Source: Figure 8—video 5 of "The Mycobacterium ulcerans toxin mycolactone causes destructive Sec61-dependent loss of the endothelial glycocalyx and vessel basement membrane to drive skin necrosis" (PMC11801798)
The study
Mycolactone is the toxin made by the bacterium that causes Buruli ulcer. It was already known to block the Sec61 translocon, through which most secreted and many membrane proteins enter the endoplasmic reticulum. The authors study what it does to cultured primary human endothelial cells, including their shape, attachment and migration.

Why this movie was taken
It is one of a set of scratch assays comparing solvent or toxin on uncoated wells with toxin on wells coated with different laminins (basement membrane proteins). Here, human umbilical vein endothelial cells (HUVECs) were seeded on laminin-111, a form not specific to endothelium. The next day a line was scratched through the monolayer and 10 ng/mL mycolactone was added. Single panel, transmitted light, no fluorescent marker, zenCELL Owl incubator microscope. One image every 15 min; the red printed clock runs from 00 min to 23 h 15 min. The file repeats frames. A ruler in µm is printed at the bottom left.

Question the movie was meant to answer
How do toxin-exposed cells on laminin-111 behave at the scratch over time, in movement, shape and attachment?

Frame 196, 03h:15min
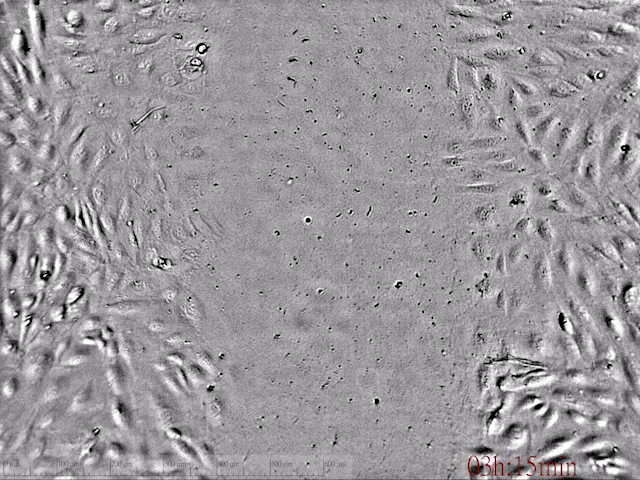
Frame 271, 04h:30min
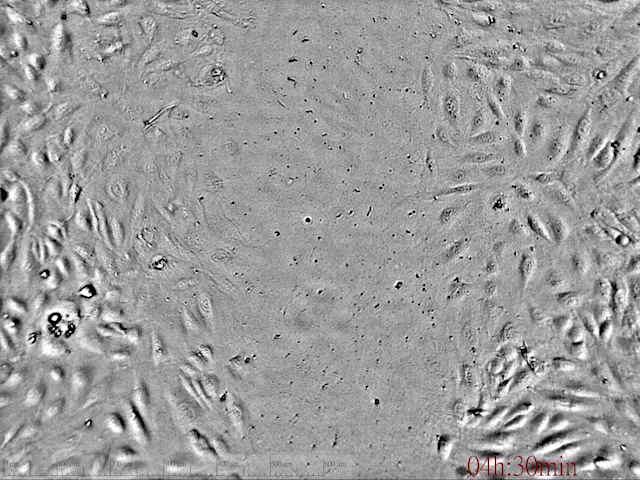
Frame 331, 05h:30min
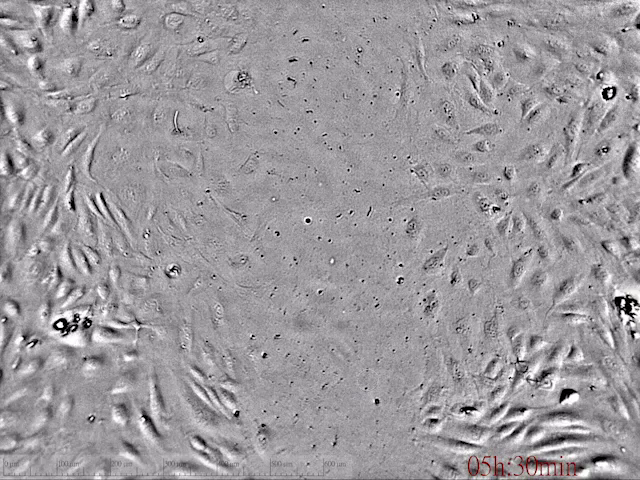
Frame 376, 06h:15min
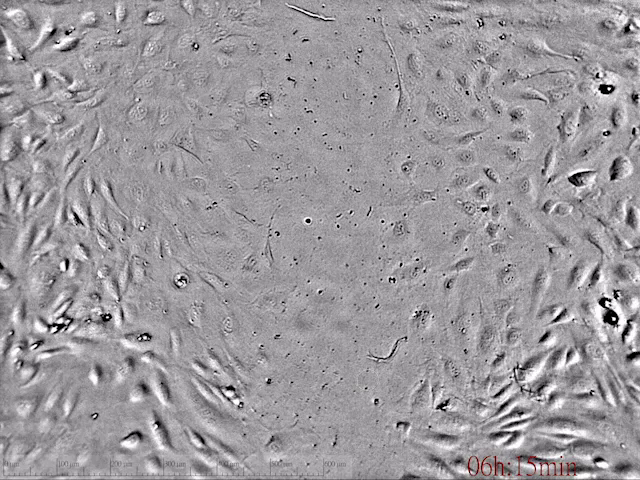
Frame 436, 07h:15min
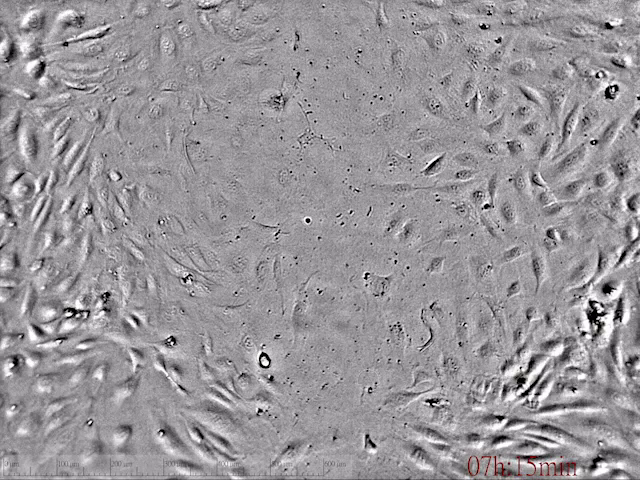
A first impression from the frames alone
Post-mitotic respreading works as a built-in adhesion test and may slow with time. Seen: between about 04h and 09h daughters commonly flatten within about 15 min of appearing as a pair. Later examples seem slower: pairs at about 12h:15min are flat by 12h:45min, and a pair at 20h:45min flattens by 21h:15min. Established: mitotic cells round up and must rebuild spread adhesions afterwards. Inference: each division repeats a detach-and-reattach test, so lengthening would report loss of adhesive capacity before overall detachment. With 15-min images and few late events, the trend is only suggestive.

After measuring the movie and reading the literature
Some toxin-treated cells re-flatten slowly after dividing
Blood-vessel cells given the Buruli ulcer toxin usually re-flatten quickly after dividing, but in 22 of 101 divisions seen after 7 hours of toxin the daughters stayed rounded for two or more 15-minute images, against 0 of 26 earlier divisions and 0 of 20 divisions in the one solvent movie; why this happens was not tested.

Dividing cells round up, split and flatten again. The first reader proposed that this acts as a repeated adhesion test, and that in toxin-treated endothelial cells on laminin-111 the flattening slows with time.

What is missing comes first. No movie measures adhesion, images are 15 min apart, there is one movie per condition, and the only solvent movie is on uncoated plastic. An automatic contrast-decay measure, which follows my scoring (rho 0.69), does not separate toxin from solvent (p=0.97) and shows only a weak toxin trend (p=0.10). This movie alone does not differ significantly from solvent (6/44 vs 0/20, p=0.16).

Round cells were found automatically in five movies and shuffled strips were scored without labels, giving 147 divisions. On laminin-111, daughters still round for two or more images occurred in 0/23 divisions before 12 h and 6/21 after. The late timing holds after correcting for the choice of cut-off (p=0.008). It is a minority: 5 of 11 divisions after 16 h scored zero, and the graded trend is weak (p=0.10). The reader's 12h15 example is mostly wrong (7 of 8 scored one image); the 20h45 one is right.

The slow class recurs in the three other toxin movies and in none of 20 solvent divisions. Together, toxin movies give 0/26 before 7 h and 22/101 after (permutation p=0.002). Late timing repeats on laminin-411 and -511 but not uncoated (p=0.19). The first slow events appear at 7.25 h uncoated, 9.5 h on 411, 12.25 h on 111 and 17.75 h on 511, an order that is only descriptive.

Other results against the adhesion reading: partly spread daughters become somewhat more frequent in solvent too (rho 0.43, p=0.056); toxin cells stay rounded longer before dividing (rho 0.33, p=0.0002) and some slow daughters bleb, so slower mitotic exit may contribute; on laminin-511, 3 of 4 divisions after 16 h were slow.

Adhesion loss is still the most reasonable cause. The paper reports loss of fibronectin, integrins and laminin alpha5, and re-adhesion of pre-exposed HDMECs only on laminin-511. It never mentions division, and its Figure 8 and four supplements plot none. Respreading timing is known elsewhere, as under oncogenic Ras.

My judgement: a late, minority slow class in these HUVEC toxin movies is seen; its cause and its dependence on coating are untested. Imaging every 1-2 min in replicate solvent and toxin wells on every coating would settle it.

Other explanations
1. Scoring, sampling or detection differences between wells (about 25%). For: 15-min steps; automatic measure not significant; DMSO images look different and needed a lower detection threshold; uncertain strips were left out. Against: shuffled scoring; the time effect inside toxin movies holds by permutation, where image style is constant.

2. Slower mitosis or mitotic exit, or prolonged blebbing, rather than weak adhesion (about 20%). For: images spent rounded before division increase with toxin time (pooled rho 0.33, p=0.0002; DMSO -0.36, p=0.17); several slow daughters bleb. Against: slow and fast divisions do not clearly differ in rounding time (1.82 vs 1.59 images, p=0.09). Both could act together.

3. Crowding, focus, position or time in culture (about 10%). For: some slow cases are in crowded banks or at edges; mild drift in DMSO. Against: same distance from the centre (213 vs 206 px); several are isolated.

4. Sick interphase cells that round and re-flatten. Real in these strips. Clear cases were excluded; a few single-to-flat cases may remain, scored p=0.

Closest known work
Nearest opened: PMC11801798, the source. Same toxin and wells, and declining re-adhesion already reported by replating and rounded counts. Left as new: timing at individual divisions.

PMC7614879 (opened): bright-field timing of post-mitotic respreading, dependent on contractility and retraction fibres; Ras makes it faster. Same kind of measurement, no toxin.

PMC3624791 (opened): dividing podocytes detach; shares 'division as an adhesion risk', but the cause is failed division and aneuploidy.

PMC10104879 (abstract only): integrins in mitotic cells bind matrix but do not support spreading. Background.

PMC4125307 (abstract only): mycolactone, fibroblast cytoskeleton and collagen enzymes; division not mentioned in the opening shown.

No paper found that times post-mitotic respreading under mycolactone or another Sec61 inhibitor (searches 31-37); the search covers titles and abstracts only.

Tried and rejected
Drift: jumps above 2 px in the main movie are confined to the first two images and about 10h45, none of which is near a slow event. The first detector script gave no output and was replaced. Main and laminin-511 candidates were not filtered for contrast drop; uncoated, laminin-411 and the final DMSO set were, with a rule keeping 88% of known divisions, which may lose slow events unequally. Edge, end-of-movie, crowded and uncertain strips were mostly left out. A tripolar division was in the DMSO movie (22 h), so it is not a toxin effect. Figure 1 movies (30-min interval, HDMEC) were judged too coarse and not opened. Laminin-511 vs the other toxin movies at 7-12 h is not significant (0/14 vs 10/53, p=0.11). Uncoated has no time trend (p=0.19). An earlier draft miscounted the 12.0-12.25 h divisions; the right count is 7 of 8.

